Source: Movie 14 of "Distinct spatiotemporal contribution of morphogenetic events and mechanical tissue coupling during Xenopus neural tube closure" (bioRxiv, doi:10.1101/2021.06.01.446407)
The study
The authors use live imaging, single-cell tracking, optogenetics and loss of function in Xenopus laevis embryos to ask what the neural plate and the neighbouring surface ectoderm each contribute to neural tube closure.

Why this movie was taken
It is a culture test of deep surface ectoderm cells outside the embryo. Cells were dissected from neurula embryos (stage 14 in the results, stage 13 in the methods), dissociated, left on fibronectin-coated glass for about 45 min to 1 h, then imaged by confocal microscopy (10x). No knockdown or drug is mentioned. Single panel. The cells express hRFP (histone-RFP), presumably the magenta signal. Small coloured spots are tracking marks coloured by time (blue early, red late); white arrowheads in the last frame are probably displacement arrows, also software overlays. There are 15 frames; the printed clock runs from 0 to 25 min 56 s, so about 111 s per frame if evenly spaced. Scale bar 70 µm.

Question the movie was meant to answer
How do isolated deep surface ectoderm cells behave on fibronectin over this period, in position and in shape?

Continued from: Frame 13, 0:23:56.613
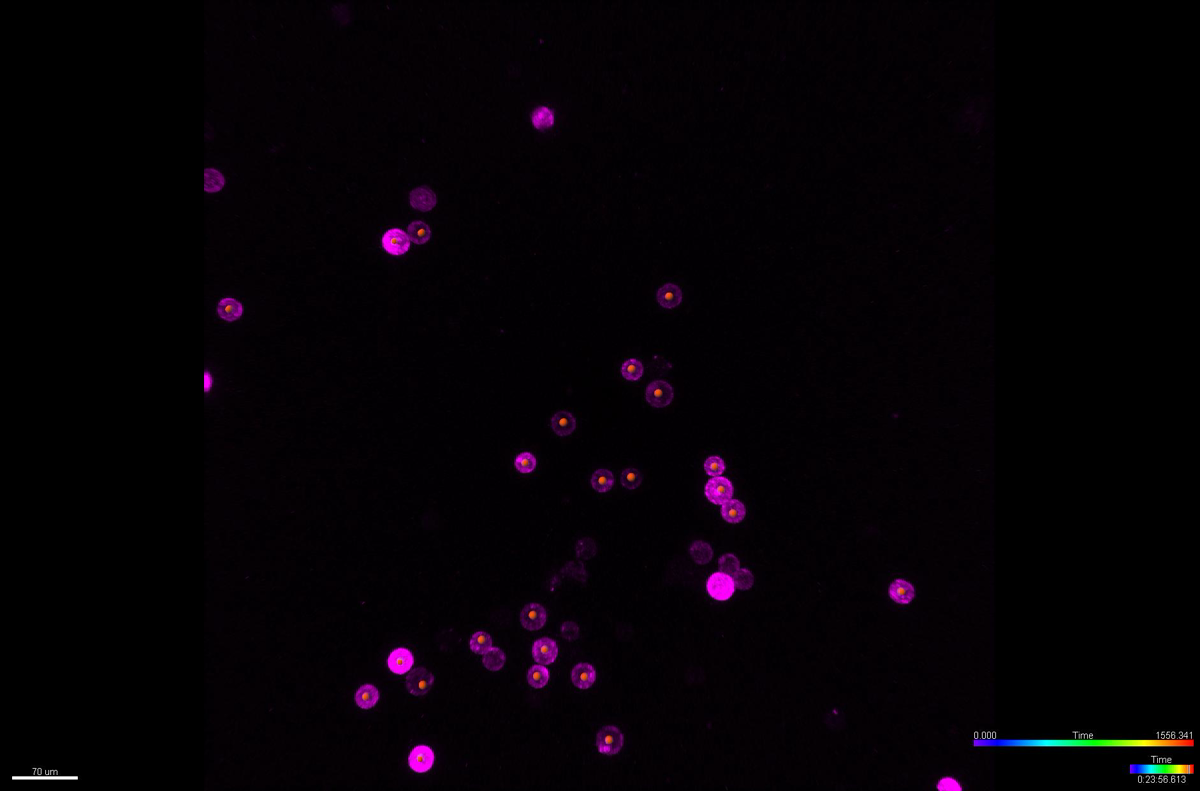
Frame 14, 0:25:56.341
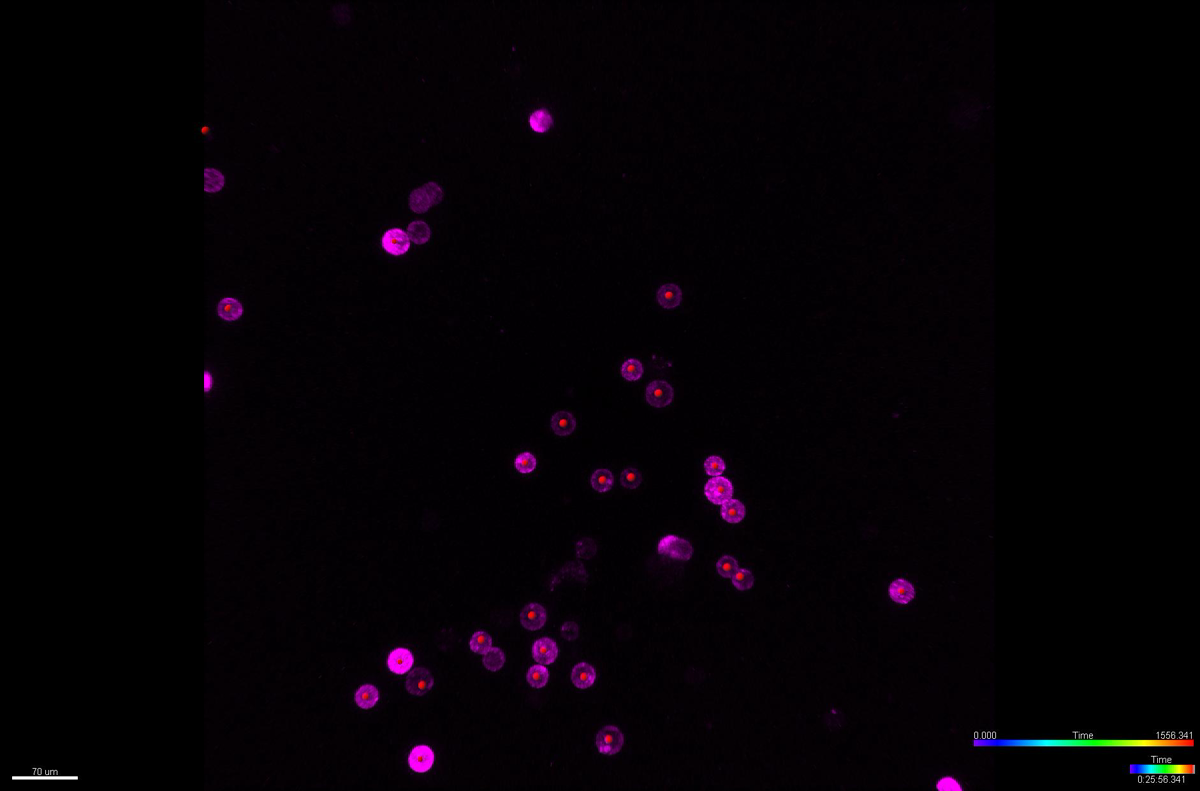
The anchored deep ectoderm cells end the movie as they began, round, unspread and within about 1–2 µm of their positions, most of which is common drift. The loose pair, however, reverses. The bright cell travels back roughly 65 µm and its partner about 20 µm, and they overlap again as a bright crescent against a dimmer body, next to the faint third body. More than 30 µm/min without spreading fits rolling or flow, not crawling. The separation was transient, so a thin unseen tether or shared local currents could link the cells. The doublet they struck stays paired, and its nudged cell is back within about 1 µm of its place, so it is probably held better than they are. The faint pair opens into two bodies again, and the isolated bright cell shifts only about 4 µm.

Over 26 minutes, then, isolated deep cells show no clear autonomous migration on fibronectin. Gastrula ectoderm cells behave alike on this substrate, adhering well while strong cortical contractility keeps them round and nearly immobile [PMC7815211], so contractility may limit these cells too. They may instead need neighbours, in vivo cues or more time, and without a migrating control here, poor attachment cannot be excluded.

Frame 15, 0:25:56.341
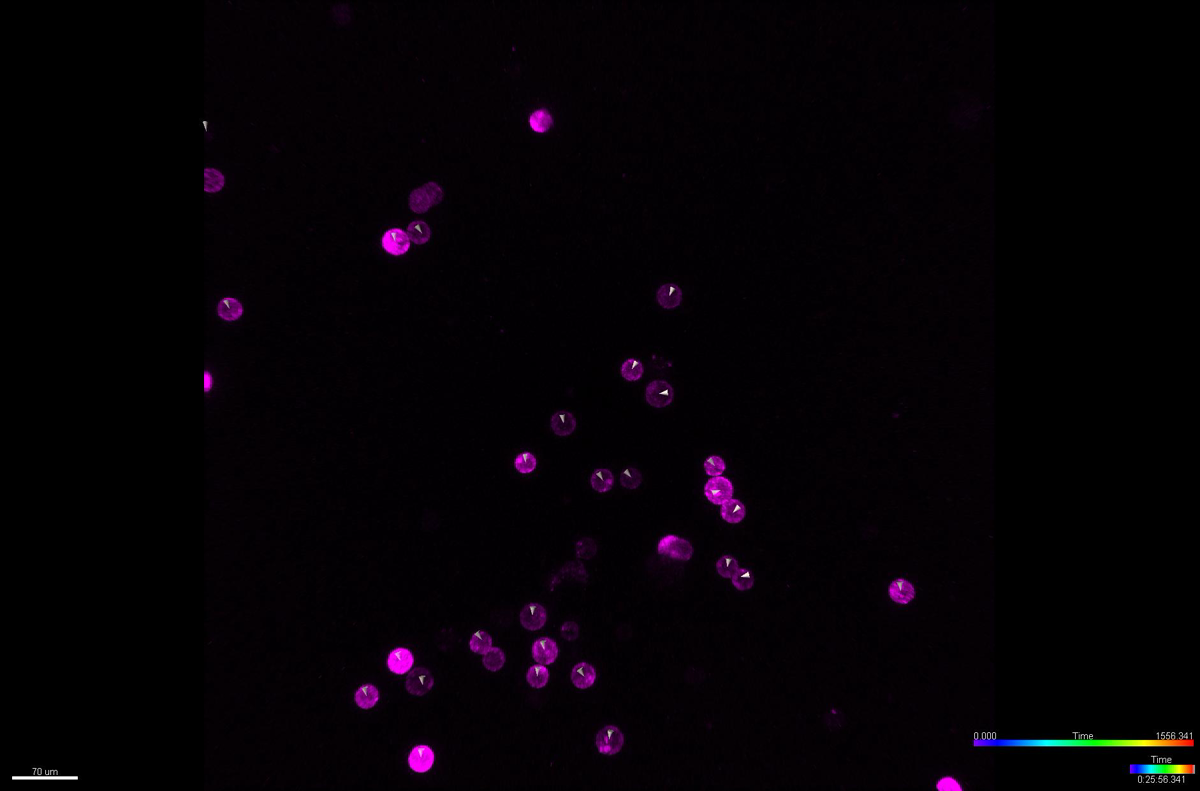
The deep ectoderm cells do not change here: the clock is the same, and every single, pair and row of three keeps its place, round outline and hRFP signal. Only the overlay differs, with probable displacement arrows replacing the tracking spots.

The arrows show no visible shafts, so net displacement over 26 minutes was probably too small to extend beyond the arrowheads, roughly 10 µm long. That fits net shifts of about 1–2 µm, of which some 1.7 µm is a drift common to all the settled cells; what remains is less than 1 µm per cell. Most arrowheads point roughly along that drift, while a few differ, probably from small nudges or tracking error; neither suggests directed migration.

The loose pair and the isolated bright cell carry no arrows, so this summary covers mainly the settled cells. It supports little net travel by isolated deep cells on fibronectin, but cannot say whether adhesion, protrusion or missing tissue cues limit them.

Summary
Deep surface ectoderm cells could reach the midline by gripping fibronectin through integrins and crawling with actin-driven protrusions, or by being carried by neighbouring tissue. This culture leaves single cells and small clusters with only the matrix. At 0:00 nearly all are compact and round, about 26–33 µm across, and at 25:56 the settled cells still are. They show no resolvable lamellipodium, spreading or front–rear axis. They shift by about 1–2 µm, nearly all of it shared drift; less than 1 µm per cell remains. Cortical tension probably outweighs integrin-based traction: gastrula ectoderm cells adhere well to fibronectin, yet Rho-kinase-driven contractility keeps them round and immobile [PMC7815211]. Weak attachment would look the same here.

A few cells do move while staying round. One bright cell rolls further into view at the field's edge, slides back by 5:59, and by 7:59 has stopped, cut off by the edge. Another wanders, moving about 18 µm between 11:58 and 15:58 and later turning back. A loose pair, beside a faint third body out of focus, slides and tumbles in bouts, jumps about 25–45 µm by 23:57, nudges a doublet, then returns and overlaps again by 25:56. Reversal, speed and lack of spreading favour rolling or local flow over crawling. I saw no clear division.

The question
Settled deep ectoderm cells stay in place and stay round on fibronectin for 26 minutes, with no clear sign of autonomous migration or spreading. The movie answers this clearly for these cells: comparing 0:00, 5:59, 15:58 and 25:56 shows the same positions, outlines and contacts, and the short final arrows agree. It answers only partly whether deep cells can migrate. The loosest cells carry no final arrows, thin protrusions may be missed at 10x, the period is short, and there is no migrating control. It therefore does not show that deep cells are passive in the embryo, where neighbours and other cues are present. In the study's companion recording of the intact embryo, marked deep cells travel together with the superficial cells near them without overtaking them, which fits being carried but does not prove it.

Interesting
1. Settled and loose cells coexist. They could differ in integrin adhesion or identity, such as stray superficial cells, or simply in how they landed, for instance on top of another cell. I am confident of the difference, not its cause. Test with gentle controlled flow, adhesion and layer markers, and a β1-integrin block. Rho-kinase inhibition, which makes gastrula ectoderm cells motile [PMC7815211], would test whether contractility holds the settled cells still.

2. Contacts outlast movement. The row of three persists, and the struck doublet stays paired at 23:57 and 25:56, its nudged cell returning to place. The loose pair separates and rejoins, suggesting cadherin adhesion or a thin tether, though shared currents could explain the rejoining. Confidence is moderate for persistent contact, low for a tether. Test with membrane-GFP at high magnification and calcium removal or C-cadherin depletion.

3. The faint pair repeatedly opens and closes (two bodies at 5:59 and 25:56, nearly one disc at 13:58 and 23:57). Passive rocking is most likely, but contractile forces at their contact could rotate them. Confidence in an active cause is low. Test with 3D imaging, myosin inhibition and passive beads nearby.

